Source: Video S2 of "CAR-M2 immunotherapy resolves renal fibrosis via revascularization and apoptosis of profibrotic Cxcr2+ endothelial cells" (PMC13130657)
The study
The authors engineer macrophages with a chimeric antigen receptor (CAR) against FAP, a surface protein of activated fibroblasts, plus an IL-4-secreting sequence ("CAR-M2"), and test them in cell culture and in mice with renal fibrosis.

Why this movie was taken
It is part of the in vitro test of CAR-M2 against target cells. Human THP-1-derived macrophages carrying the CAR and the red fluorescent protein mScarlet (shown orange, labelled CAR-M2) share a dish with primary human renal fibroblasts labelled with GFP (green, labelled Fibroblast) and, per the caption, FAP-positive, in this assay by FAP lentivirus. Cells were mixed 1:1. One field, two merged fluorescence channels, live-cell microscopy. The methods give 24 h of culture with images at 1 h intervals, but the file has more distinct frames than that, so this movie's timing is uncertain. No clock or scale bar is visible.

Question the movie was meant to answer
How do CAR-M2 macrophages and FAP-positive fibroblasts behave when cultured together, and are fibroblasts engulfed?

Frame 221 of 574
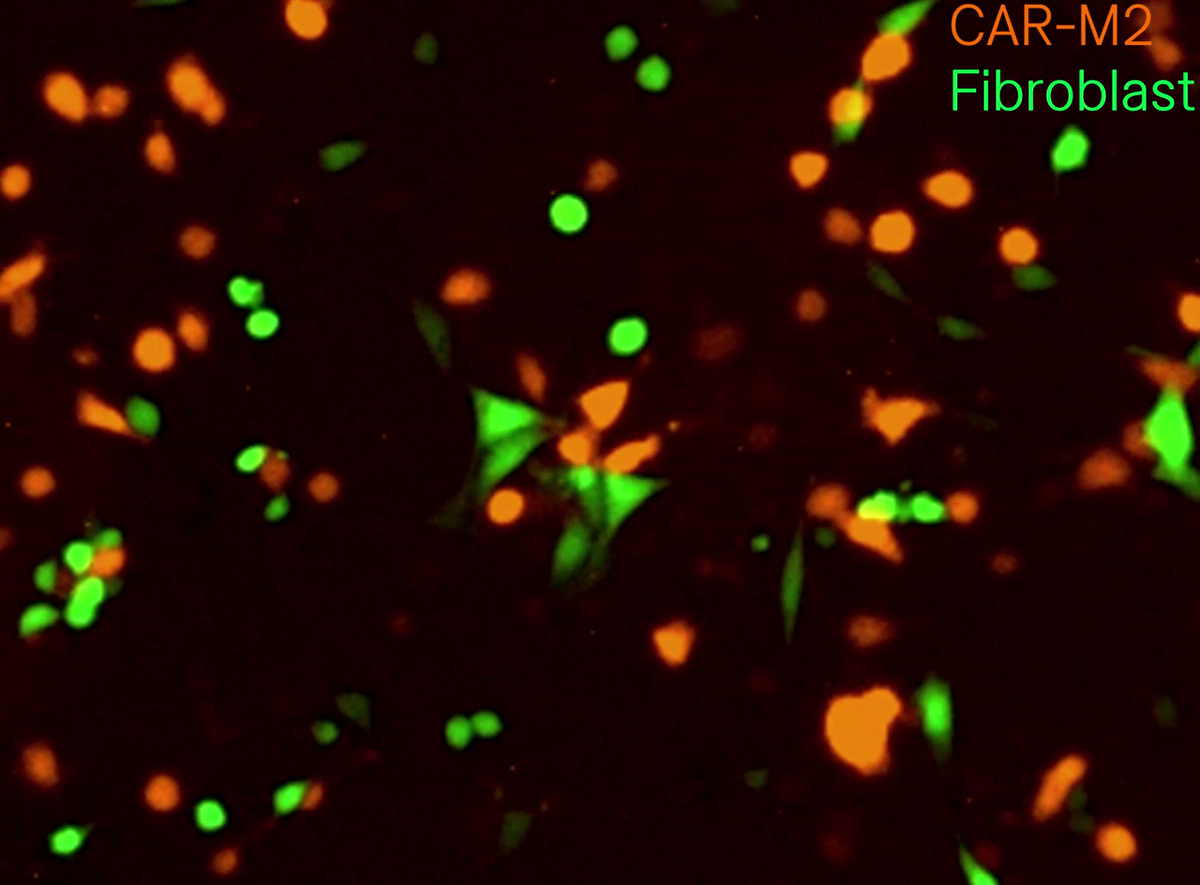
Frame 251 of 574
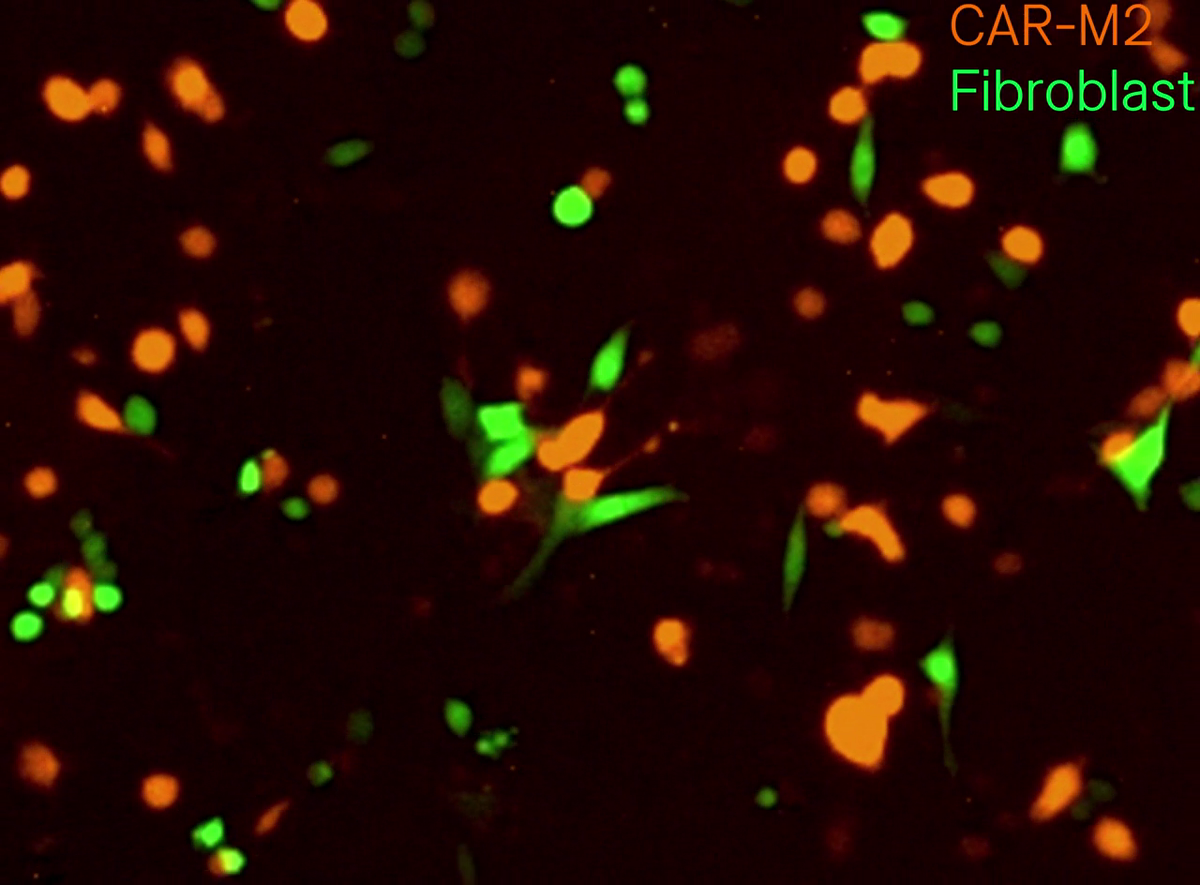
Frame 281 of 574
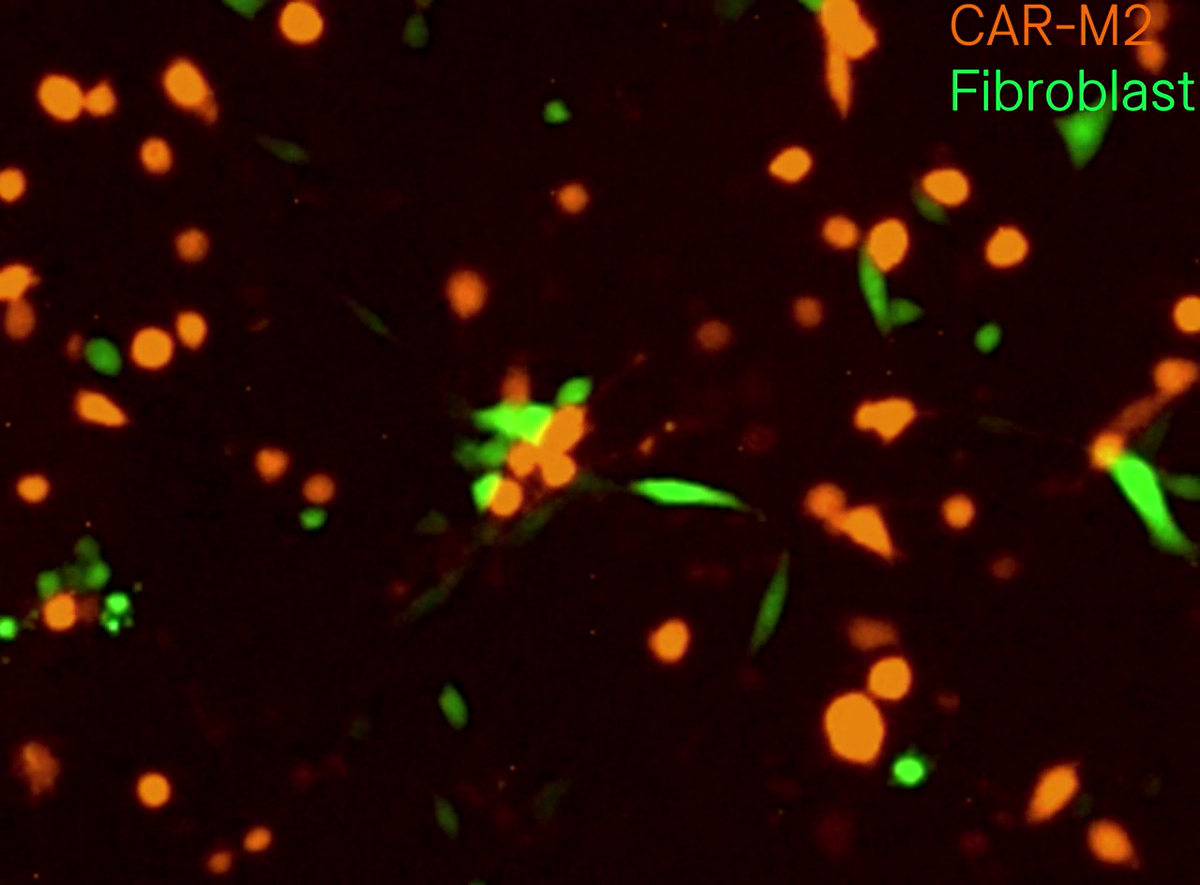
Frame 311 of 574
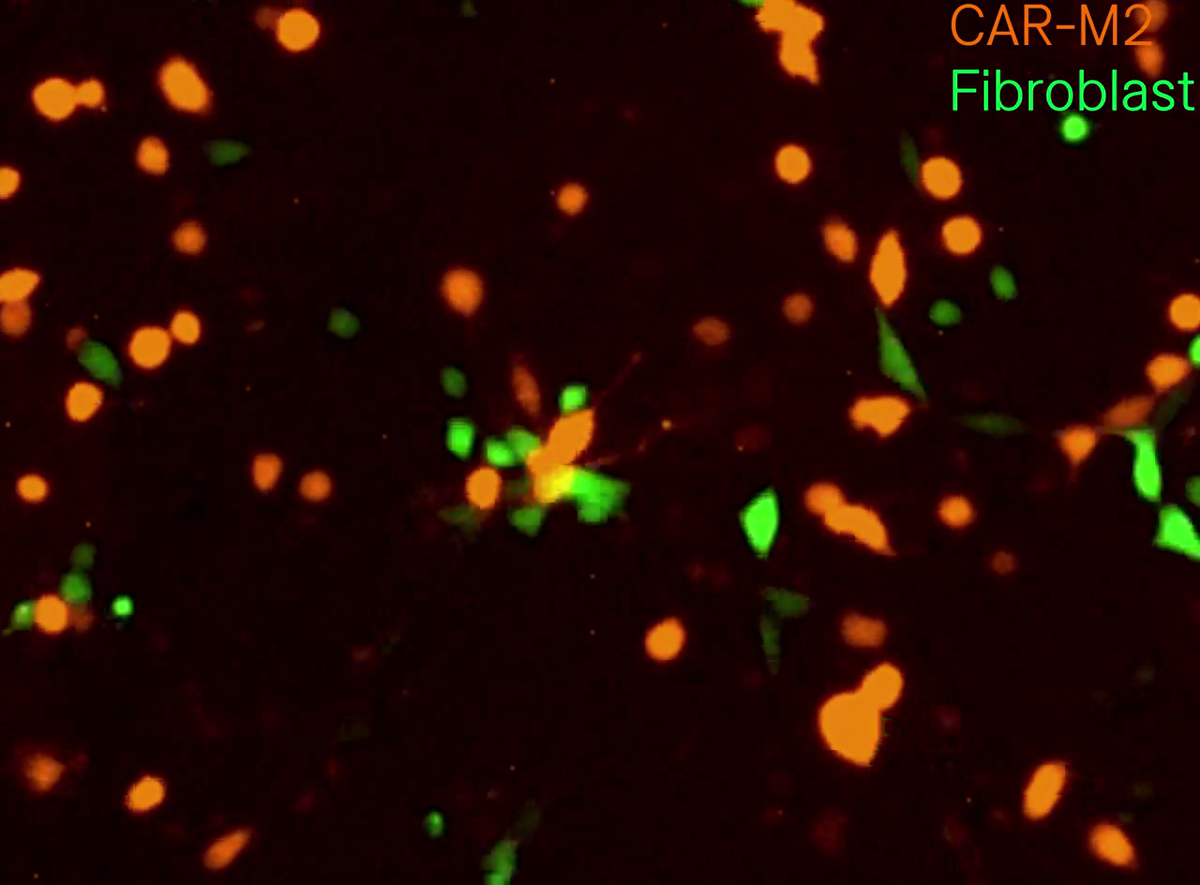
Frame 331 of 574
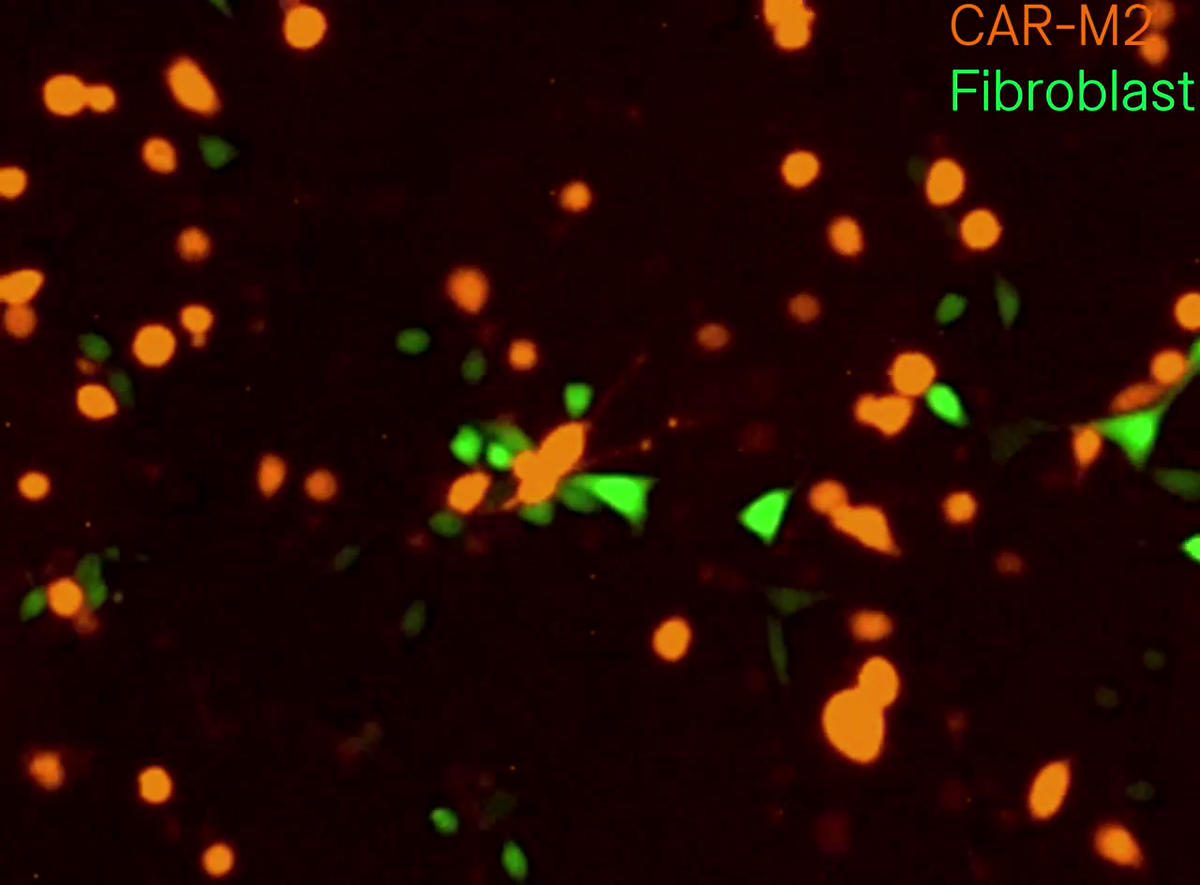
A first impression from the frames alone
Fibroblast death may be linked to division. Several dying fibroblasts share one history: a cell rounds, forms two bodies, and one or both then bleb or break up. Examples are the pair right of centre (lost by about frame 251), one presumed daughter near the bottom (breaking up at frame 251) and another pair right of centre (two bodies at frame 423, condensed by 467, broken up by about 551). The central fibroblast stays a smooth sphere at frames 503-544, then fragments at 551, like a cell dying in a stalled mitosis. The notes record each event, but not the shared pattern. Mitotic stress from transduction, light or secreted factors could produce untouched deaths without CAR contact.

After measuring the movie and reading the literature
Some fibroblasts die soon after they divide
In one co-culture film, 8 of 10 clearly dividing fibroblasts lost at least one daughter within ten time points, but other fibroblasts died without dividing and the excess over comparison cells is borderline, so no causal link to division is shown.

The tests that would settle this cannot be run: there is no nuclear marker, no death dye, and no film of fibroblasts alone or with CAR-negative macrophages. What follows is from one field, scored by eye and unblinded.

The first reader saw fibroblasts round up, become two bodies and then break up. That is in the film. It holds about 95 distinct images, each shown for about five frames, and I inspected the whole field in tiles. Ten clear divisions can be followed. Where both bodies could be measured in the first two-body frame (8 of 10) their areas agree within about 12%, and several separate or respread, so they look like daughters rather than dying lobes. In 8 of 10 divisions at least one daughter blebbed, shrank or fragmented within ten time points; in 3 of 10 both did; in 2 of 10 neither did. First losses came 5-10 time points after the split.

Whether division matters is much less certain. Fibroblasts vanish throughout, and many die with no division in view. Of randomly chosen cells at the same times, 4 of 19 scoreable ones were lost, against 11 of 20 daughters. Fisher p is 0.048, but rises to 0.11-0.21 if one to three of the ambiguous cells I dropped were losses. There is no excess in the first five time points (2/20 against 1/19), and the window was chosen after looking. The central cell that fragments near frame 551 is not seen to divide; its long sphere fits stalled mitosis, detachment or apoptosis equally.

Visible macrophage contact is not needed in every case: the 198 and 223 pairs and the central cell were 72-172 pixels from bright red cells, while four pairs were 2-10 pixels away and one 19-29. Unlabelled macrophages, light, transduction stress and secreted factors remain open.

I lean, at about even odds, to cells already under death pressure that finish mitosis and lose daughters in early interphase; coincidence in a dying population is the main rival. The pattern itself is known: TRAIL-treated cells slow apoptosis in S/G2/M, divide, and siblings die together soon after (PMC7271993). Only the setting is new.

The source paper does not mention division. Figure 1J reads reduction in fibroblasts as phagocytosis, so deaths without engulfment, after division or not, could inflate that number. That is an inference, and the most useful point here.

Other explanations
1. Coincidence in a dying population (about 35%). For: green area falls about eight-fold, controls die too (4/19), statistics fragile. Against: 8/10 divisions with a loss.
2. Defective mitosis as main cause (about 10%). For: some pairs seem to rejoin (158-163, 203-213, 438-443). Against: most splits are prompt and near-symmetric. No chromosome label, so untested.
3. Light or lentiviral stress. A possible source of the pressure in the best explanation, untested. Against light alone: high light prolonged mitosis without cell death in RPE1 cells (PMC10620154).
4. Macrophage contact. For: four of ten pairs were 2-10 px from bright red before death. Against: the 198 and 223 pairs and the central cell were 72-172 px away. Unlabelled macrophages cannot be excluded.
5. The two bodies are apoptotic lobes (about 5%). Against: equal areas, separation, respreading.
6. Central cell in stalled mitosis: cannot tell; detachment or apoptotic rounding fit equally.

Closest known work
Nearest, opened: PMC7271993 (passages): TRAIL-treated NCI-H460 cells; apoptosis slowed in S/G2/M in favour of mitosis; siblings die synchronously soon after. Same: death of daughters soon after division. Differs: known death ligand, cell-cycle reporter, cancer cells. What is left as new: only the setting (FAP+ fibroblasts with CAR-M2), without a control for cause.
PMC6303304 (opened, passages): sister times-to-death correlate under vincristine. Differs: leukaemia cells, drug.
PMC10620154 (opened, passages): light prolongs mitosis, no cell death seen at high light.
PMC12216399 (opened, passages): CAR-macrophage cytotoxicity to cancer cells; passages read do not link it to target division.
PMC4506520 (abstract only): p53-mediated post-mitotic apoptosis after drug-induced missegregation.
Nothing found on CAR macrophages and post-division death of targets in 10 searches or fewer; not an exhaustive search.

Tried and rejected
Automated death baseline: 46% of tracks lost per 10 steps, link failures included; not usable and not supportive. Shorter windows: no excess up to 5 steps. First distance mask: counted saturated green as red; replaced in a check. Apoptotic lobes: disfavoured by symmetry and respreading. Splicing or general bleaching: not seen. Repeat in mmc2: not testable. A 15 min interval (24 h / 95) is unproven, so latencies are in steps.

